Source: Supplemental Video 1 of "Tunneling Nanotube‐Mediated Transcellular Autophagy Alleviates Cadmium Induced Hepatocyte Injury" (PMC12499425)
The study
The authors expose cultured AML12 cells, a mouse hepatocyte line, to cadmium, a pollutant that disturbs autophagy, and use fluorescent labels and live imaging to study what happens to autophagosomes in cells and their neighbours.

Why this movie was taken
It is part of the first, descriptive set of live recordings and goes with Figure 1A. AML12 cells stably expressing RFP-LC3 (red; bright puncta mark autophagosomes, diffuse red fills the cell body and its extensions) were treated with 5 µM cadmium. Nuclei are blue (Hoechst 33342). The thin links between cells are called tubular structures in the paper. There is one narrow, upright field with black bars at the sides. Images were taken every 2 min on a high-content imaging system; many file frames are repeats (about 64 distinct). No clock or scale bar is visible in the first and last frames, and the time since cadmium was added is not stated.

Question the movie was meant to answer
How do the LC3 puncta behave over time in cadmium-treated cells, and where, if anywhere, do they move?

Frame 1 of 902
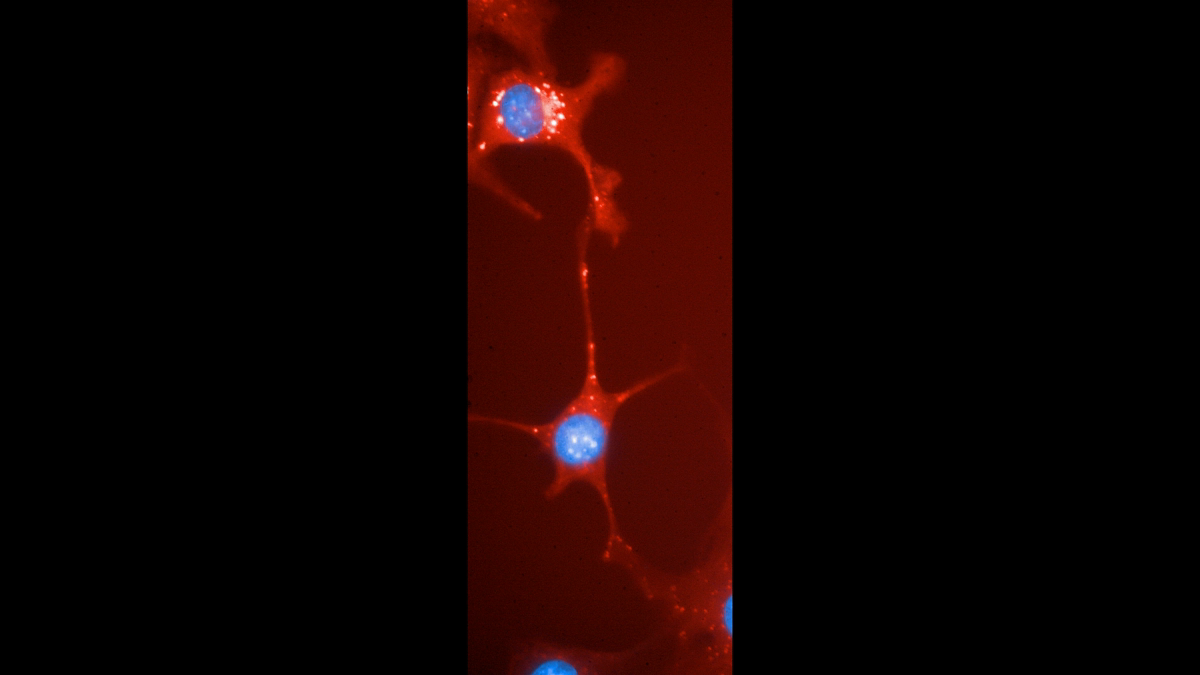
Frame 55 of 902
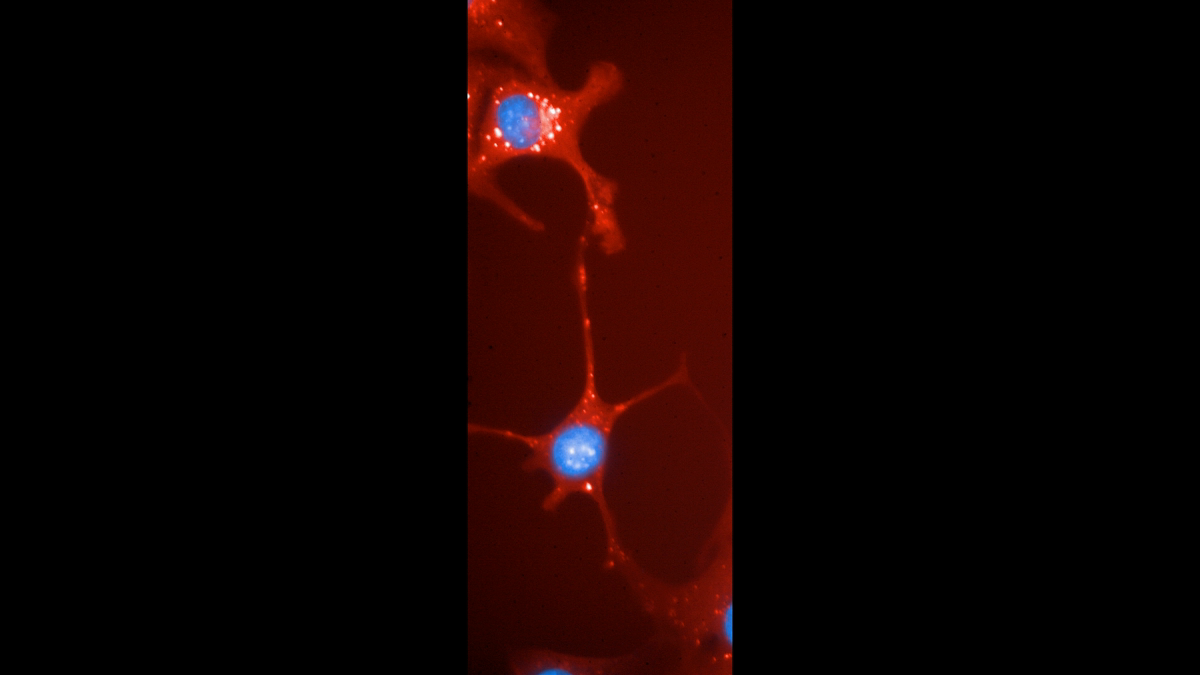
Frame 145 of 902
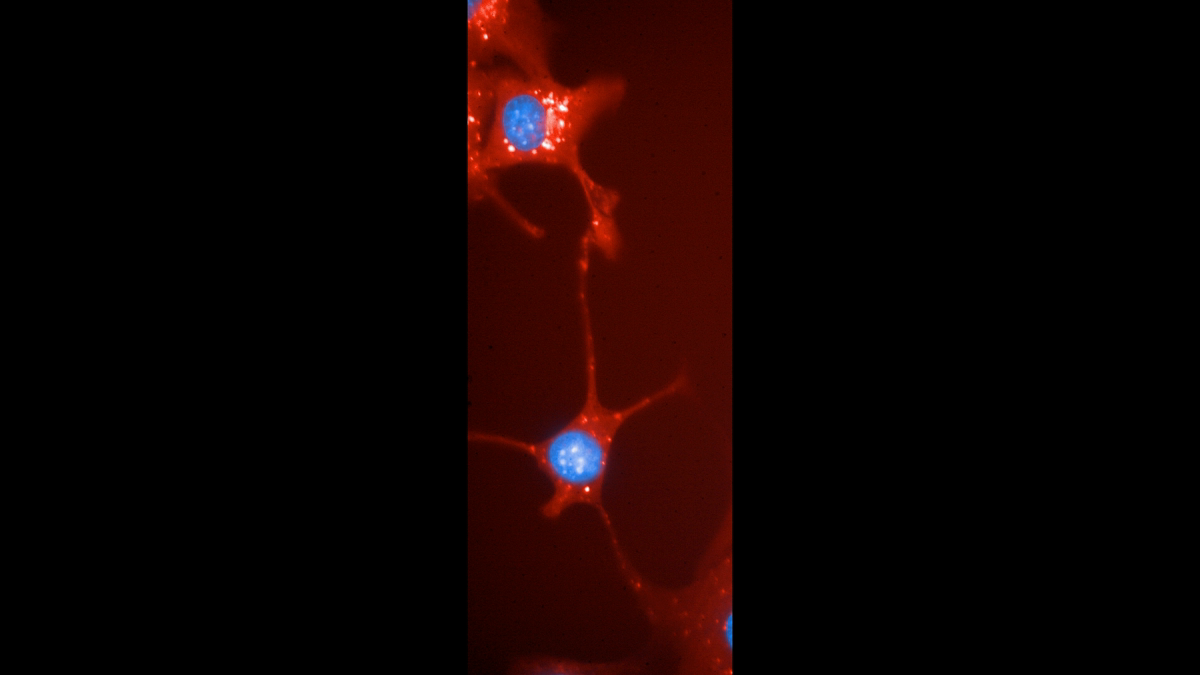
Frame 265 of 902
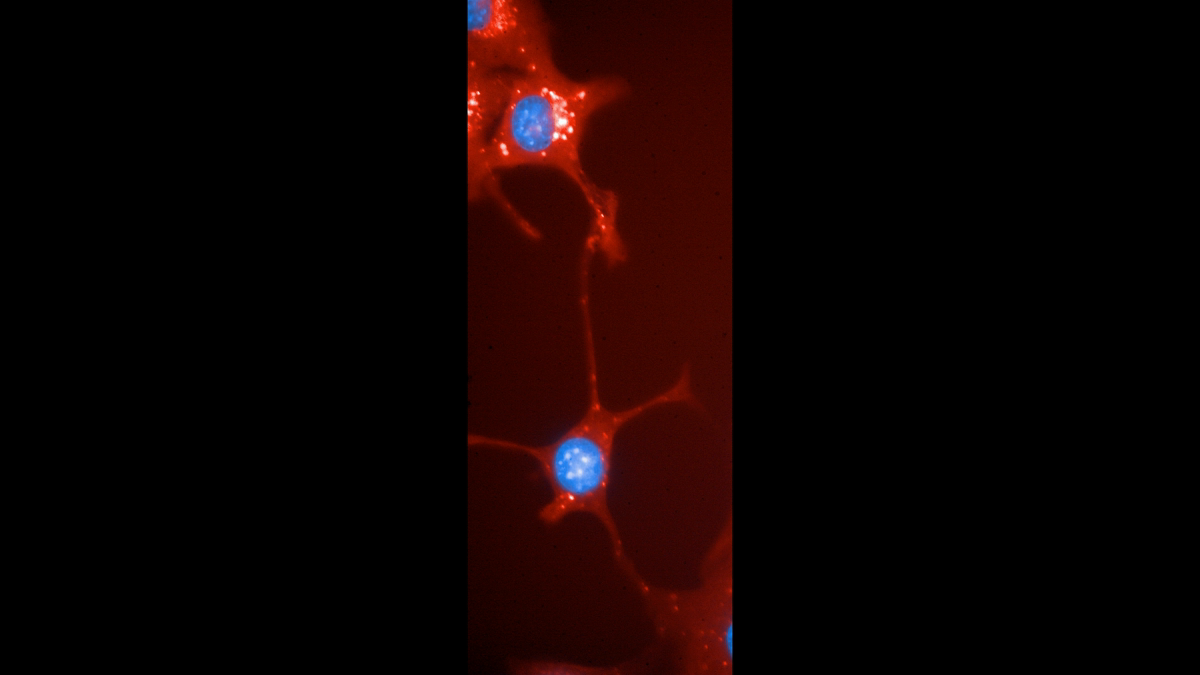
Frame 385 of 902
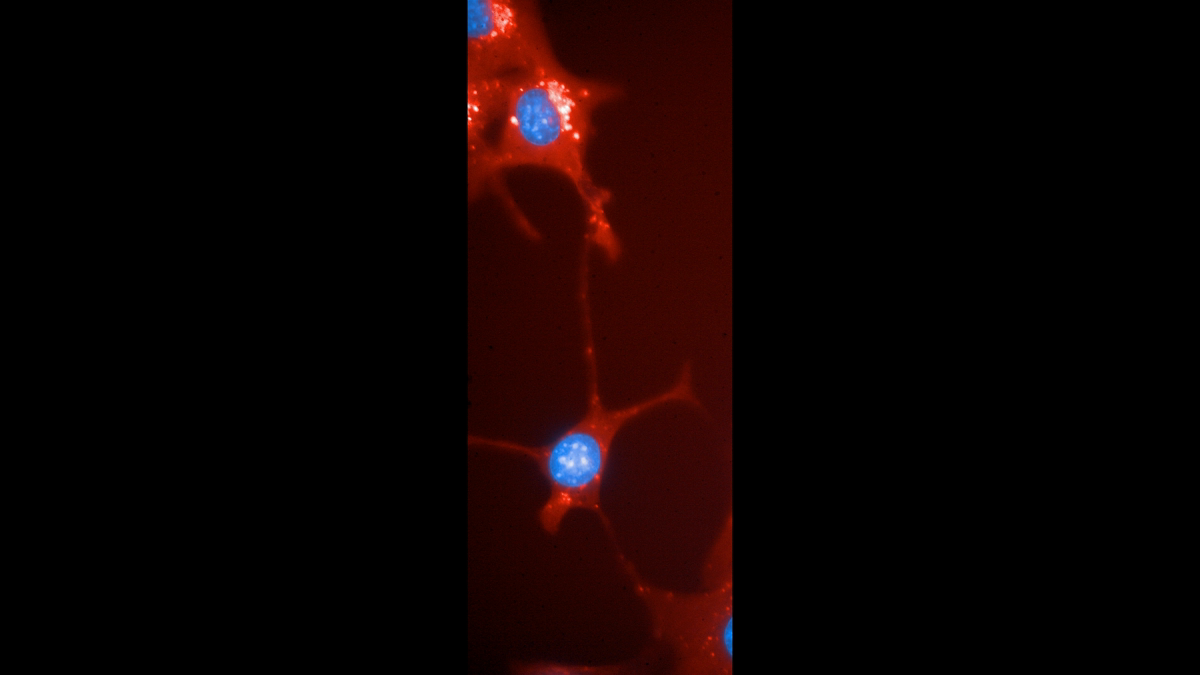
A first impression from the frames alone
LC3 bodies travel through a tube with net direction toward the neighbour that already holds more. In the frames, LC3 puncta in the link move in runs and stalls, mostly away from the lightly loaded central cell and toward the heavily loaded upper cell. A brief reversal occurs near the base (frames 145-219). Stalls beside moving puncta and the reversal argue against bulk flow and suggest motors. Known: autophagosomes ride microtubules, and LC3 vesicles have been reported in tunnelling nanotubes. Inference: this may be intercellular autophagosome transfer, and its direction is not simple relief of the fuller cell. No single punctum is followed from body to body, so transfer is unproven. It remains the most consequential behaviour here.

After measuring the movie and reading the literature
LC3 dots travel up a bridge between cells
In one pair of cadmium-treated mouse liver cells, bright LC3 dots move along one thin bridge, mostly from the sparsely dotted cell toward the densely dotted one, which is the same movement the authors already show as transfer in their Figure 1A.

The first reader saw a real behaviour, but in one link of one cell pair, with no untreated movie. The tests that would settle its meaning (motor or microtubule block, lumen continuity, two-colour label in this pair, many pairs scored by load) cannot be run on these files.

The film holds 61 distinct pictures over two hours [1,4]. A kymograph of the link shows LC3 dots that stall, run and stall again [7]. Three of three clear mid-link crossings go up, from the sparse central cell toward the crowded upper cell [7,21]. Three events are too few alone, so I used a measure without tracking. It favours the upper cell in all 12 choices of reference frame and stretch (0.24-0.65, p 0.002-0.039), with 7 to 10 of 10 time blocks agreeing [34]; shuffled frames give zero [21]. Greedy tracking in the uncorrected frame is less clean, with 5 to 7 downward tracks [12].

Bulk flow is unlikely as the main cause. Some dots stand still while others pass or move, a few go back near frames 115-219 [7,21], and the bias is equal before and after the upper lamella's clear retraction [13,34]. Motors remain an inference.

Two results weaken a special meaning. The right arm of the central cell also shows a weaker outward bias (p 0.012), though the left arm and lower link do not [34]. The link is dim just below the lamella early on, and diffuse red falls sharply from the upper cell into it [13,14], so a touching, closed process is possible.

The source paper already uses this movie in this way. Figure 1A follows the same upward dot with arrows and the text calls it transfer [9,11,20]. The figure starts with the dot already in the link and skips from 32 to 78 min, when dots mingle in the lamella [20,29]. Video 2 and Figure 1C show faint red dots approaching a green cell's nucleus, by eye only [35,36]. The paper reports two-way transfer, mainly from damaged to normal cells [11,19]. Outside it, one-way LC3 vesicle traffic in such tubes was reported in carcinoma cells [22].

What remains is that the recipient holds more dots. Total signal is 1.6-2.0 times higher at a low threshold, but at the strictest threshold the ratio falls below one in 3 of 7 images, where saturation hides upper-cell signal [34]. The upper cell also has more diffuse label [21]. This is one pair, and load as the cause is untested. The finding is sound but chiefly the paper's own.

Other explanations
1) Bulk flow or retraction carrying everything upward. For: the upper lamella retracts after about frame 445, and slow upward creep near the top accompanies it [7,13]. Against: the bias is as strong up to frame 445 as after (0.27, 0.26) [34], and some dots stay still while others move [7,21]. About 0.12 as main cause.
2) Outward transport in a process of the central cell that ends at, or overlaps, the upper cell, without an open lumen. For: the link is very dim at y 235-255 in frames 1-99 between a dot-filled swelling and the lamella; diffuse red falls from about 140 in the upper cell to about 20 in the link at frames 835-895 [13,14]; the right arm also shows an outward bias (0.106, p 0.012, 8/10 blocks) [34]. Against: left arm 0.069 (p 0.48) and lower link 0.007 (p 0.91) show none, so outward bias is in 1 of 3 other arms, and the upper link is about three times stronger with the same settings (0.306) [34]. Width changes make the lumen undecidable. About 0.35; compatible with active transport.
3) Direction set by the recipient's load. One pair, load tied to expression level and threshold. About 0.04.
4) Drift, repeats, bleaching. Excluded as cause by distinct images, several reference frames, shuffle and capped brightness [4,21,34]. Under 0.03.

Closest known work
Nearest: PMC12499425 (source, opened in passages): same movie, same movement, claimed as transfer; what is left is the load comparison, n=1, and the stalls and speed. Nearest outside: PMC5400557 (opened in passages): LC3B/LAMP1 vesicles moved directionally in tubes between squamous carcinoma cells, lysosome/autophagosome vesicles from FAK-deficient to control cells whichever cell sent the tube; other cells, nm/s rates, no load comparison in the passages read. Others opened in passages: PMC10604759 (mitochondria move both ways between AML12 cells, cadmium alters direction; other organelle); PMC13325970 (healthy osteocytes send lysosomes to stressed cells rich in autophagosomes; cargo runs toward the burdened cell but is lysosomes); PMC13121836 (autophagy inhibition raises alpha-synuclein transfer irrespective of neuronal load, so simple load relief is already questioned); PMC6341166 (tubes can be open or closed; mitochondria moved one way in a tube); PMC8732932 (acidic autophagosomes go outward inside cells). Search opening only: PMC3164368.

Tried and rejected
Lab-frame greedy tracks alone (5-7 downward tracks, linking errors) [12]; replaced by correlation asymmetry in several frames [34]. The first block sign-flip used only 401 draws (p 0.007) [21]; replaced by all 1,024 sign patterns [34]. Blob counts 38-43 v 55-58 include nuclear and edge texture [14]. First masked load returned zeros through a mask bug [21]; the second (1.2-1.5 at threshold 15, but ratios below 1 at threshold 50) dropped blue-bleed pixels including the white upper cluster [28]; the third is in [34], and still below 1 in 3 of 7 images at threshold 50. Lumen test by diffuse profile: inconclusive [14]. Automatic dot detection in Video 2: mostly noise, so no count is claimed [35].

